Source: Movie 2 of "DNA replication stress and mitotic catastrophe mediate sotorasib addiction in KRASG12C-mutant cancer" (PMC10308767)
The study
Sotorasib is a drug that inhibits the mutant protein KRAS G12C. The authors made resistant sublines of human cancer cell lines by growing them in rising doses up to 5 µM, then kept them in 5 µM sotorasib. They compare resistant cells kept in the drug with resistant cells from which it has been withdrawn.

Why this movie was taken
It is the drug-free half of a pair; Movie 1 shows the same cells kept in 5 µM sotorasib. The cells are MIA-SR, the resistant subline of the human pancreatic cancer line MIA PaCa-2, cultured without sotorasib for 8 days. It is a single panel of transmitted-light live imaging (it looks like phase contrast; the methods do not say), with no fluorescent marker described. Cells were kept at 37 °C and 5% CO2. Images were taken every 10 min; the printed clock runs from 0 to 900 min over 91 frames. Scale bar 50 µm.

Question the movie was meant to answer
How do resistant cells behave over time without the drug, including any division and what follows it, compared with cells kept in the drug?

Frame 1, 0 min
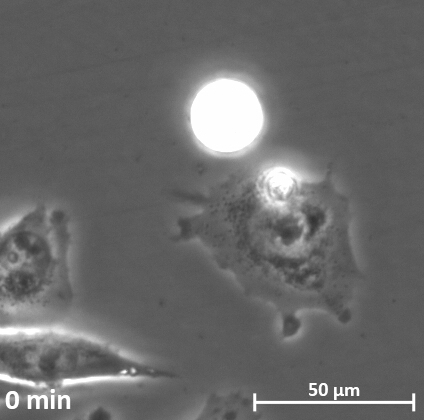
These MIA-SR pancreatic cancer cells carry KRAS G12C, which lingers in its GTP-bound state and drives growth signalling through RAF, MEK and ERK. Sotorasib covalently traps the GDP-bound mutant, so cells that proliferate in 5 µM drug must have restored enough signalling or bypassed the block. After eight drug-free days, protein turnover has probably replaced most of the inhibited KRAS, leaving the adapted network without its brake. In other inhibitor-resistant cancers, such rebound can overshoot and become toxic; the movie tests how these cells live and divide without the drug.

At the start, the population is mixed. The central cell is broadly spread, about 50–60 µm across, with thin lamella, short adherent protrusions, granules gathered around the nucleus and dark nuclear bodies that are probably nucleoli, so it appears to be in interphase. A neighbour is spindle-shaped, and another is flat with a large nucleus. Above the central cell, one cell has rounded into a smooth sphere about 23 µm wide. It may be in mitosis, but MIA PaCa-2 cultures also contain loosely attached round cells, and phase glare hides any chromosomes. The small refractile body on the central cell could be a blebbing remnant or a dying cell; one frame cannot decide.

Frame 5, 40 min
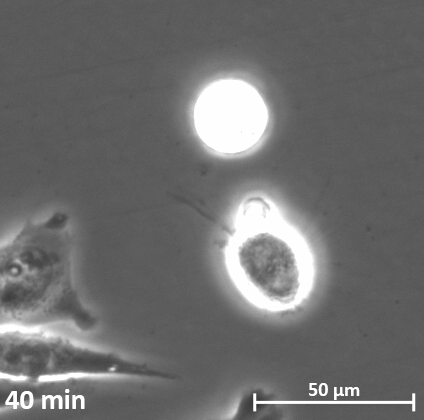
The central cell has pulled in its adhesive margin and rounded up, most likely on entering mitosis. Until 20 min it was still migrating, pushing out a long protrusion. By 30 min that arm had withdrawn to a thin strand although the body stayed flat, and within the next 10 min the lamella collapsed into a compact oval about 25–30 µm across. In dividing cells generally, CDK1–cyclin B loosens focal adhesions while Ect2–RhoA signalling contracts the actomyosin cortex against rising internal pressure, making room for the spindle. Thin strands left on the substrate are probably retraction fibres, which keep the cell anchored and can orient the spindle.

The smooth, unblebbed outline favours mitosis over apoptotic shrinkage, but no chromosomes are resolved, so division must confirm it. The refractile body moved inward with the cell, so it is attached rather than loose. The round cell above neither divided nor respread. The flat neighbour extended a new protrusion, so the contraction is not shared across the culture.

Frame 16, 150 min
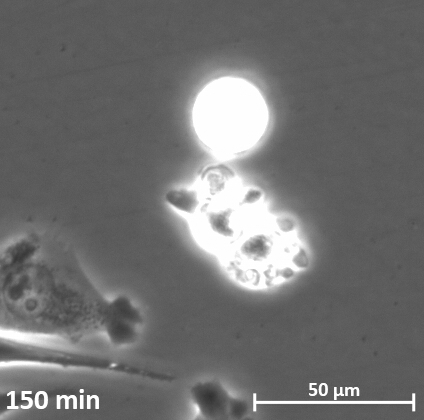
The central cell has probably left mitosis and begun dividing, blebbing heavily as it does so. It finished rounding by 60 min and held a smooth sphere about 24–26 µm wide through 130 min. Within the next 10 min it lengthened and covered itself in blebs, and by 150 min it was roughly 40–45 µm long with two dark-centred lobes. The plateau of 70 min or more fits a spindle aligning chromosomes until the checkpoint releases APC/C. The lobes lie along the cell's earlier long axis, as expected if retraction fibres helped orient the spindle.

During cytokinesis in other cells, polar blebs vent pressure created by the contracting equatorial ring. Here blebs and vesicle-like bodies crowd both lobes. A drug-kept cell in Movie 1 blebs as heavily when it divides, so this need not signal excess contraction, although apoptosis may still be starting; neither a clear furrow nor chromosomes are visible, and respreading would separate these outcomes.

The round cell above has now outlasted this cell's whole rounded phase, making ordinary mitosis less likely. The flat neighbour keeps remodelling its edge and now extends a thick, lobed protrusion.

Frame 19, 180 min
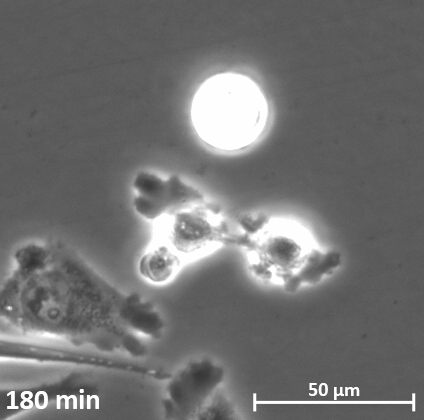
The central cell has completed most of cytokinesis, confirming that its rounding was mitotic. A waist formed by 160 min, narrowed at 170 min, and by 180 min joined two daughters only by a strand about 9 µm long. The actomyosin ring has presumably compacted the spindle midzone into an intercellular bridge. Abscission, usually completed by ESCRT-III, is not evident.

The dark central regions, probably reforming nuclei, have moved from about 14 to 29 µm apart. Both daughters are readhering through thick, lobed protrusions at opposite outer ends. In other adherent cells, Rac-driven spreading at the poles helps stretch the bridge, which probably happens here too.

This organised respreading makes apoptosis during division less likely, and the earlier blebbing now fits vigorous cytokinesis. One daughter carries a rounded, vesicle-filled body about 11 µm wide, either a large bleb or the earlier attached debris, so its health is unsettled. The round cell above remains unchanged, while the flat neighbour keeps ruffling its edge.

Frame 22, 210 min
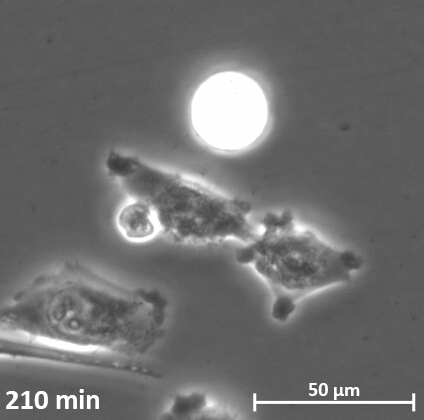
Both daughters have now flattened back onto the substrate, so this drug-free cell has completed the mitotic shape cycle with two viable-looking products. They respread out of step: the daughter carrying the refractile body was flat and granular by 200 min, whereas its sister stayed rounded until then and flattened by 210 min. As CDK1 activity falls, integrin adhesions presumably re-form while cortical tension relaxes. The sister's concave edges between thick-tipped protrusions suggest that actomyosin is pulling against new anchorage points.

The visible bridge shortened by 190 min as the daughters spread back toward each other, and they now meet at a narrow junction. Abscission may be hidden there; persistent contact neither proves nor excludes it.

The vesicle-filled body has lasted 30 min and travelled with its daughter. Ordinary blebs retract within minutes, so it is more likely the debris or dying fragment attached before division. The round cell above is still unchanged, while the flat neighbour has replaced its thick lobes with a broader, thinner front.

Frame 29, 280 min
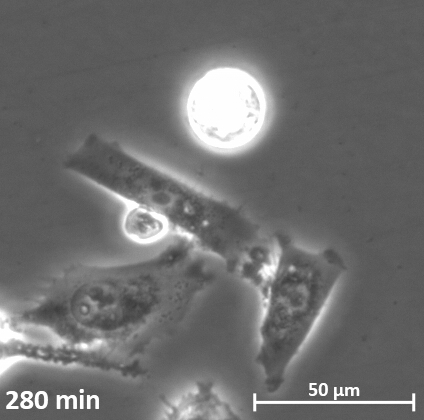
Both daughters have moved from re-anchoring to polarised, migratory shapes, so this drug-free division has so far given two active cells. The daughter carrying the refractile body lengthened from about 50 to 65 µm and replaced its thick tip with a broad, thin front. Its sister turned across the division axis, into a wedge about 50 µm long. Rac-driven actin growth at the ends and myosin tension along the straight sides probably produce these shapes. Dark bodies in the clearing cell centres may be nucleoli re-forming in G1.

Their junction churned with small ruffles, then became a bright, steep boundary at 280 min, perhaps as the sister pulls back; abscission remains unresolved. The flat neighbour, pushing out successive thick lobes, crawled forward to touch the first daughter.

The round cell is slowly swelling, from about 22.5 µm at the start to 24.5 µm now, and granular patches have appeared near its rim since about 260 min. A gradual failure of volume control, as in early lytic death, would explain both better than reattachment. The spindle-shaped neighbour's smooth process abruptly turned rough and beaded by 280 min, possibly as it retracts.

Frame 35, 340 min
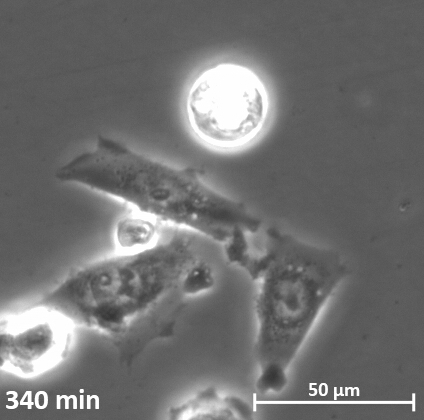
The spindle-shaped neighbour has lost its long process and contracted into a compact, rounded cell, and the collapse came suddenly after a slow prelude. From 280 to 320 min the process stayed about 35–45 µm long while its beads coarsened into lumps, probably as its membrane and cytoskeleton destabilised. By 330 min it was gone, and at 340 min the body stands thick beside the flat neighbour, about 22 µm across. Mitotic entry is possible, since the first dividing cell also rounded within 10–20 min, but the long beading did not precede that rounding, so stress or early death remains open.

The daughters are pulling apart: their bright boundary has opened into a gap crossed by a dark, lumpy connection, too thick to identify as a midbody. Both stay flat, with clear nuclei and changing protrusions, consistent with healthy early interphase.

The persistently round cell has swollen further, to about 25 µm, as its interior dims and granular patches line both sides of the rim without respreading, favouring slow deterioration over reattachment.

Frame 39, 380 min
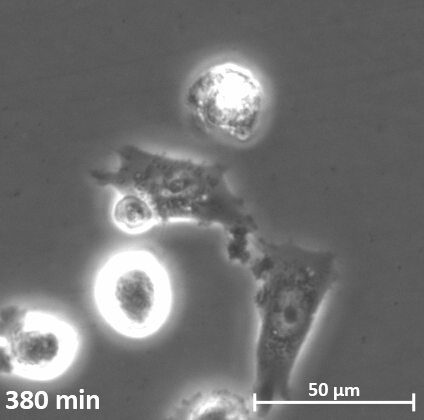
The flat neighbour has probably entered mitosis, with nuclear changes preceding its rounding. Its dark nucleoli were distinct until 350 min, then blurred into a mottled texture by 360–370 min while its lamella thinned and withdrew. By 380 min it had collapsed into a smooth oval about 23 by 27 µm. In mitotic cells generally, CDK1 shuts down rRNA synthesis and disassembles nucleoli as chromatin condenses, so this order favours prophase over stress contraction. Division must confirm it.

The persistently round cell stayed smooth and swollen through 370 min, about 12% wider than at the start (roughly 40% more volume if spherical), then within 10 min crumpled into an irregular, coarsely granular, far less refractile body. Swelling followed by sudden loss of refractile contents points to membrane rupture, hence probable lytic death, though no permeability dye tests it.

The contracted spindle-shaped neighbour has not divided, and its lobes keep shifting sides, so it remains active rather than a quiet mitotic sphere.

The first daughter shortened from about 65 to 55 µm, keeping the refractile body. Fine threads stretched to the lumpy connection at 360–370 min, so the daughters remain tethered and abscission is still unproven.

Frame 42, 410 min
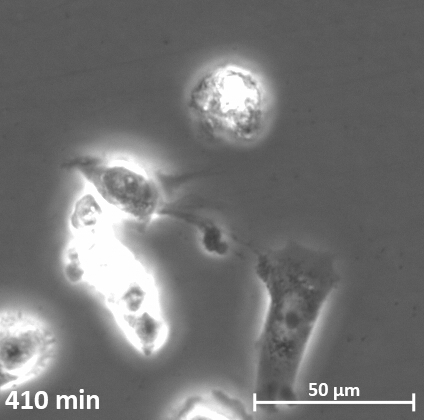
The flat neighbour's rounding was probably mitotic, as suspected: it stayed oval through 390 min, then by 400 min had pinched into two lobes, each with its own dark centre, about 20 µm apart. The furrow formed within about 20 min of full rounding, against roughly 100 for the first divider, so anaphase may have come unusually early. By 410 min the waist is no longer visible and the pair is one bright, elongated mass, about 40 µm long, with blebs. The furrow may have regressed, dying daughters may be blebbing, or phase glare may hide an intact cleft; respreading should separate these.

The first daughter contracted from a flat sheet to a compact oval within 20 min, leaving retraction fibres and thinning its tether to its sister; the refractile body still lies at its flank, now also against the dividing neighbour. Only about four hours after birth, a second mitosis is unlikely; stress-driven contraction or early death fits better, weakening my reading of both daughters as healthy. The sister remains flat with a clear nucleolus. The crumpled cell has not recovered, consistent with death, whereas the contracted spindle-shaped neighbour shows a ruffled fringe, suggesting partial respreading.

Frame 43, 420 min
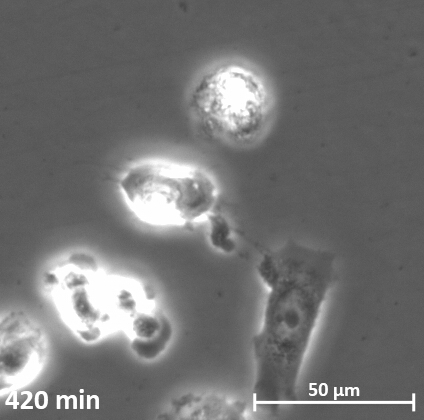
The flat neighbour's division now looks more likely to have kept its furrow than lost it. The bright mass has separated from the first daughter, and indentations on opposite sides again mark two lobes with dark contents, so glare or overlap probably hid the cleft at 410 min. Both lobes bleb vigorously, one bearing a smooth, crescent-shaped bleb about 12 µm wide. Cortical tension probably still drives cytoplasm through weak patches of membrane attachment. The first divider blebbed and then respread, so this alone does not signal death, and complete separation remains unproven.

The first daughter has contracted further into a thick, refractile oval about 30 by 20 µm. It shifted roughly 14 µm toward its sister, probably because its opposite anchorage gave way while the tether held and shortened; the lumpy connection now abuts it. Adhesion loss under contractile stress fits best, with early death still possible. The sister remains flat with clear nucleoli, so the siblings' fates are diverging, and the crumpled cell shows no recovery.

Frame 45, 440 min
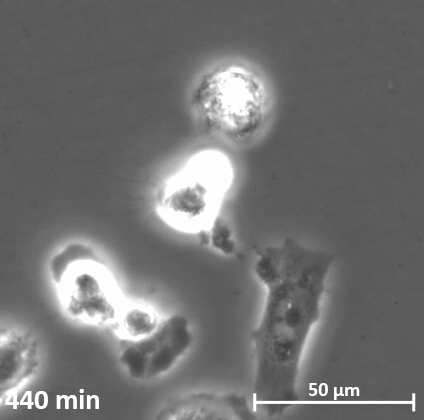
The flat neighbour's two daughters are finishing cytokinesis and starting to readhere, so its furrow evidently held. Their waist sharpened by 440 min between two dark-centred bodies about 19 µm apart, and each daughter is spreading a thin sheet from its outer pole, the smaller one's now about 25 µm across. The 12 µm crescent I called a bleb at 420 min was more likely the start of this lamella, since it broadened and flattened instead of retracting. Opposed polar spreading, probably Rac-driven, repeats the first division and argues against death during mitosis; abscission is not visible.

The first daughter is worsening. By 430 min it sprouted several small blebs, and by 440 min it had drawn in further, with one large smooth bulge and its granular contents clumped at the other end. Early apoptosis, where caspase-cleaved ROCK1 commonly drives blebbing, is now my leading guess. Reversible contractile blebbing remains possible, because nothing has fragmented; the bulge is not a convincing furrow. Its sister stays flat with a distinct nucleolus, so their fates keep diverging.

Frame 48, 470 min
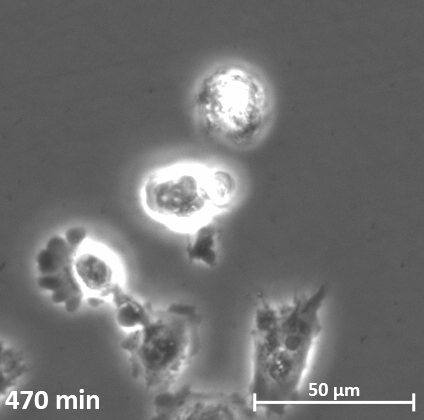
The first daughter is blebbing violently but reversibly, so its actomyosin cortex is still working. Its large smooth bulge had given way to a dark lobe by 450 min and was gone by 460 min as the cell re-formed a compact body. Retraction needs cortex rebuilding and myosin activity, so the cell is not yet dead. A second rounded structure at its flank at 450 min, about 10 µm wide with concentric, vesicle-like contents, looks like the refractile body it carried before contracting; a similar ringed edge protrudes at 470 min, so this may be that body partly hidden rather than a new bleb. Apoptotic cells also bleb reversibly, and only fragmentation or respreading will decide.

Its sister pulled back about 15 µm, shedding retraction fibres by 460 min, then pushed out a spike by 470 min. The tether is no longer visible across the widened gap, and its lumpy remnant stays beside the first daughter; late abscission or mechanical rupture would both fit.

The flat neighbour's daughters respread out of step, as in the first division. The smaller flattened by 450 min and is now granular and ruffling, while the larger stays thick, its outer lamella split into rounded lobes. A dark sphere about 8 µm wide sits at their junction, too large for a midbody and probably a bleb.

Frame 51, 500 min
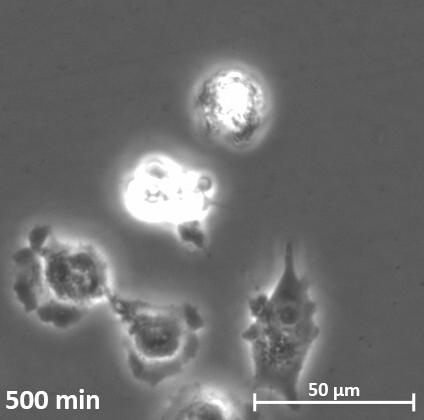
The flat neighbour's division has now yielded two spread daughters, so this second drug-free cell has also completed the mitotic shape cycle. The larger daughter's separate lobes merged into one crescent-shaped lamella by 480 min and split again by 490–500 min as its body flattened. Such cycling probably reflects Rac-driven actin sheets alternating with myosin-powered retraction. The dark sphere at their junction was gone by 480 min, supporting a bleb, but a narrow, lumpy connection still joins the pair; abscission remains unproven.

The first daughter stays contracted. The ringed structure at its edge was out of sight by 480 min, retracted or hidden by glare, and new small blebs appeared by 500 min, while its body became so refractile that little of its interior shows. Sustained rounding with a still-active cortex keeps early apoptosis likely, though it has not fragmented. Its sister instead narrowed its spike into a leading process and became a spindle about 50 µm long with a distinct nucleolus, so their divergence persists. The crumpled cell shows no recovery, and the contracted spindle-shaped cell has moved out of view without dividing, so its fate is unknown.

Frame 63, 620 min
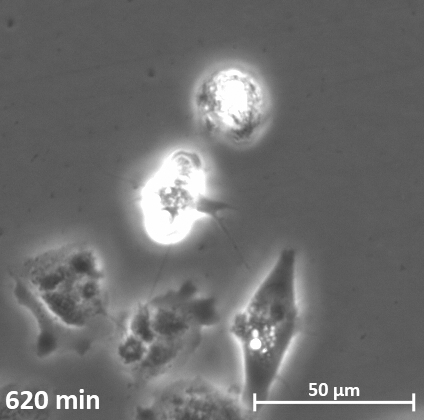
The first daughter has shifted from rapid blebbing to a slower, lobed state while partly re-anchoring. Small blebs came and went until about 540 min. By 550 min two unlike structures stood out at opposite ends: a smooth hemispherical bulge about 14–16 µm wide, which has persisted to 620 min while slowly broadening into the body, and a vesicle-filled sphere about 10–11 µm wide whose concentric texture matches the refractile body this cell carried before contracting. The smooth bulge suggests slow cortical repair; the sphere is probably not new. The cell also extended a flat process ending in a long thread. Over three hours of contraction without fragmentation weakens my leading guess of early apoptosis, though slow death remains possible. The lumpy tether remnant left this daughter at 550 min and merged with the flat neighbour's smaller daughter, leaving a fine strand between them.

Its sister lost its slender leading process by 560 min, then rebuilt a broader one, so it remains motile. Refractile vesicles accumulated around its centre, including one about 4 µm across by 620 min. They may be lipid droplets, macropinosomes or engulfed material.

The flat neighbour's daughters flattened further, and their lumpy connection thinned to a faint thread, consistent with approaching abscission. Both bodies broke up into dark lobes by 600 min, probably dorsal ruffles or vacuolated cytoplasm, although abnormal nuclei cannot be excluded.

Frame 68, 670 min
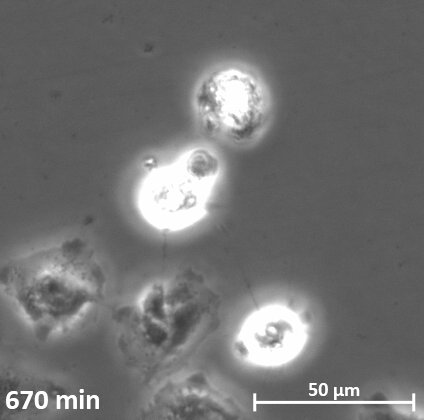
The second daughter of the first division has now contracted too, about four hours after its sibling, so their fates are converging and my reading of this one as the healthier cell no longer holds. It was still a spindle with a distinct nucleolus at 630 min; by 640 min its rear had let go, leaving bristling retraction fibres. By 650 min it had rounded, and it is now a refractile oval about 22 by 19 µm, with vesicles clustered at its centre. Coming only about eight hours after birth, with no visible nucleolar fading beforehand, this is more likely stress-driven contraction or early death than mitosis, though division would overturn that.

The first daughter's flat process shrank to a faint stub by 640 min and the cell rounded further, so its re-anchoring failed. Its smooth bulge flowed back into the body over the same interval, so its cortex can still rebuild and contract, if slowly. The vesicle-filled sphere at the other end keeps its 10–11 µm width and texture, as expected of the attached refractile body rather than of a living bleb.

The flat neighbour's daughters stay spread and faintly tethered. One's dark lobes merged into a single central mass, favouring ruffles or vacuoles over nuclear fragmentation; the other's remain split by bright clefts.

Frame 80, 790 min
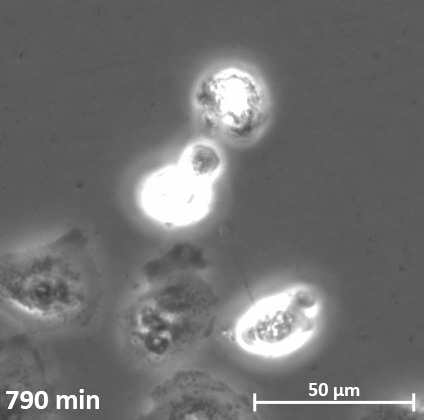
The second daughter of the first division has entered the reversible blebbing its sibling showed earlier, so both products of this drug-free division have now lost their spread form. It rounded tightly by 710 min, threw out several blebs about 5 µm wide by 730 min, smoothed by 750 min, then bulged at one end and later the other. Shifting blebs without a furrow argue against mitosis. They point to a contractile cortex losing and rebuilding membrane attachment, through stress or early apoptosis; without fragmentation, death is unproven.

The first daughter has stopped changing shape and is now a smooth, highly refractile oval with almost no visible interior. Arrested blebbing may mean that its actomyosin has relaxed or that its energy is failing. The vesicle-filled sphere beside it is unchanged but set off by a sharper notch, which fits the refractile body, or its remains, being displaced as the cell rounds more than an apoptotic fragment budding off.

The flat neighbour's daughters remain spread and their tether is no longer visible, fitting abscission or rupture. One's dark lobes keep rearranging, favouring vacuoles or ruffles, while it extends a broad thick protrusion. The crumpled cell is unchanged, supporting death.

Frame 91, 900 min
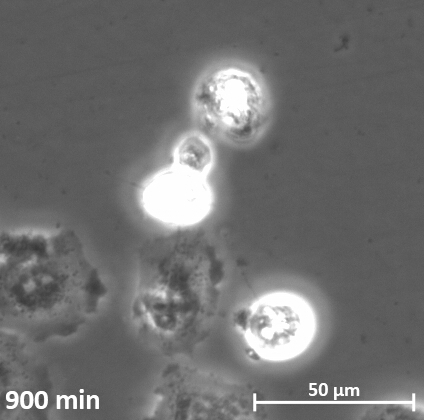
The second daughter of the first division has stopped blebbing and settled into a compact, unspread state, so it has not recovered. Its end bulges were gone by 810 min, leaving a sphere about 22 µm across that held for 90 min without a furrow, which weighs further against mitosis. Bright vesicles at its centre coarsened, perhaps as vacuoles fused. In glioblastoma cells, constitutive RAS fills the cytoplasm with phase-lucent, macropinosome-derived vacuoles before caspase-independent death (methuosis; PMC4329815), but here that is a guess; slow apoptosis also fits.

The first daughter remains a smooth, refractile oval without blebs or fragments. The vesicle-filled sphere, about 10–12 µm wide, has moved slightly around its edge but stays attached, further evidence that it is the old refractile body.

The flat neighbour's daughters remain spread, and their edges and dark lobes keep rearranging, consistent with active ruffling and vacuoles.

Thus both recorded drug-free divisions completed, but only one pair stayed spread. In Movie 1, both daughters of a drug-kept division were still flat about five hours after cleavage, an age at which the first daughter here had already contracted; the second failed later than Movie 1 runs. Death is unproven, and one control division cannot establish withdrawal as the cause.

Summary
These MIA-SR cells carry KRAS G12C. After eight drug-free days, their RAF–MEK–ERK signalling probably runs without the inhibitor's restraint, though no pathway reporter is present here. Cell shape reports the balance between adhesion, Rac-driven spreading and actomyosin contraction. The central cell rounded at 40 min, elongated and blebbed from 140 min, furrowed from 160 min and produced two flat daughters by 210 min, which became polarised by 280 min. One daughter contracted by 410 min, blebbed reversibly, held a slow smooth bulge from 550 to about 630 min, then became a quiet refractile oval, with an attached vesicle-filled body that is probably the one present from the start. The other contracted at 640–650 min, blebbed until about 790 min and stayed a compact sphere. The flat neighbour rounded by 380 min and furrowed by 400 min; its daughters were still spread and ruffling at 900 min. A persistently round cell swelled from about 22.5 to 25 µm, then crumpled abruptly at 380 min, probably by lytic death. The spindle-shaped neighbour contracted at 340 min and left the field by 500 min, with no division seen.

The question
The movie answers partly. Without drug, these resistant cells still migrate, enter mitosis and cleave: both divisions followed here completed the shape cycle (40–210 and 380–500 min). What follows differs. Both daughters of the first division respread, then lost their spread form about four and eight hours after birth (410 and 650 min) and had not recovered at 900 min. Both daughters of the second remained spread. In Movie 1, a cell kept in drug blebbed just as heavily while dividing, yet both daughters were flat when that movie ended, about five hours after cleavage. So blebbing in division is not specific to withdrawal, while loss of spreading afterwards may be. The companion H23-SR movies point the same way: daughters spread in drug, whereas without it a dividing cell's products never respread and shed fragments. Here death of the daughters is unproven, because neither fragmented or lysed. Two divisions against one give no rate, and Movie 1 is too short to match the eight-hour failure.

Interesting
First, both sisters failed while their unrelated neighbours did not. They may have inherited shared damage or excess ERK activity from their mother; confidence is low with one pair. In other cancers, withdrawing a MEK inhibitor from addicted resistant cells drives ERK past its optimum, causing arrest or death (PMC6497655). Tracking many lineages with ERK, 53BP1 and caspase reporters, with drug or a MEK inhibitor restored, would test this.

Second, mitotic timing differed: full rounding to furrowing took about 100 min in the first cell, but about 20 min in the second, and about 60 min in Movie 1. Slow chromosome alignment in one, or weak checkpoint control in the other, could explain this. Long mitosis alone need not doom daughters: a drug-kept H23-SR cell stayed rounded for about 130 min and its daughters spread, though that is another line. Labelled histone and tubulin, plus brief MPS1 inhibition, would test cause and consequence.

Third, ruffling daughters carried shifting dark lobes, and the second failing daughter accumulated refractile vesicles before and after contracting. Excess macropinocytosis, perhaps progressing to methuosis, is possible but speculative. Fluorescent dextran uptake, LAMP1 labelling, and macropinocytosis or caspase inhibitors could distinguish it from apoptosis.

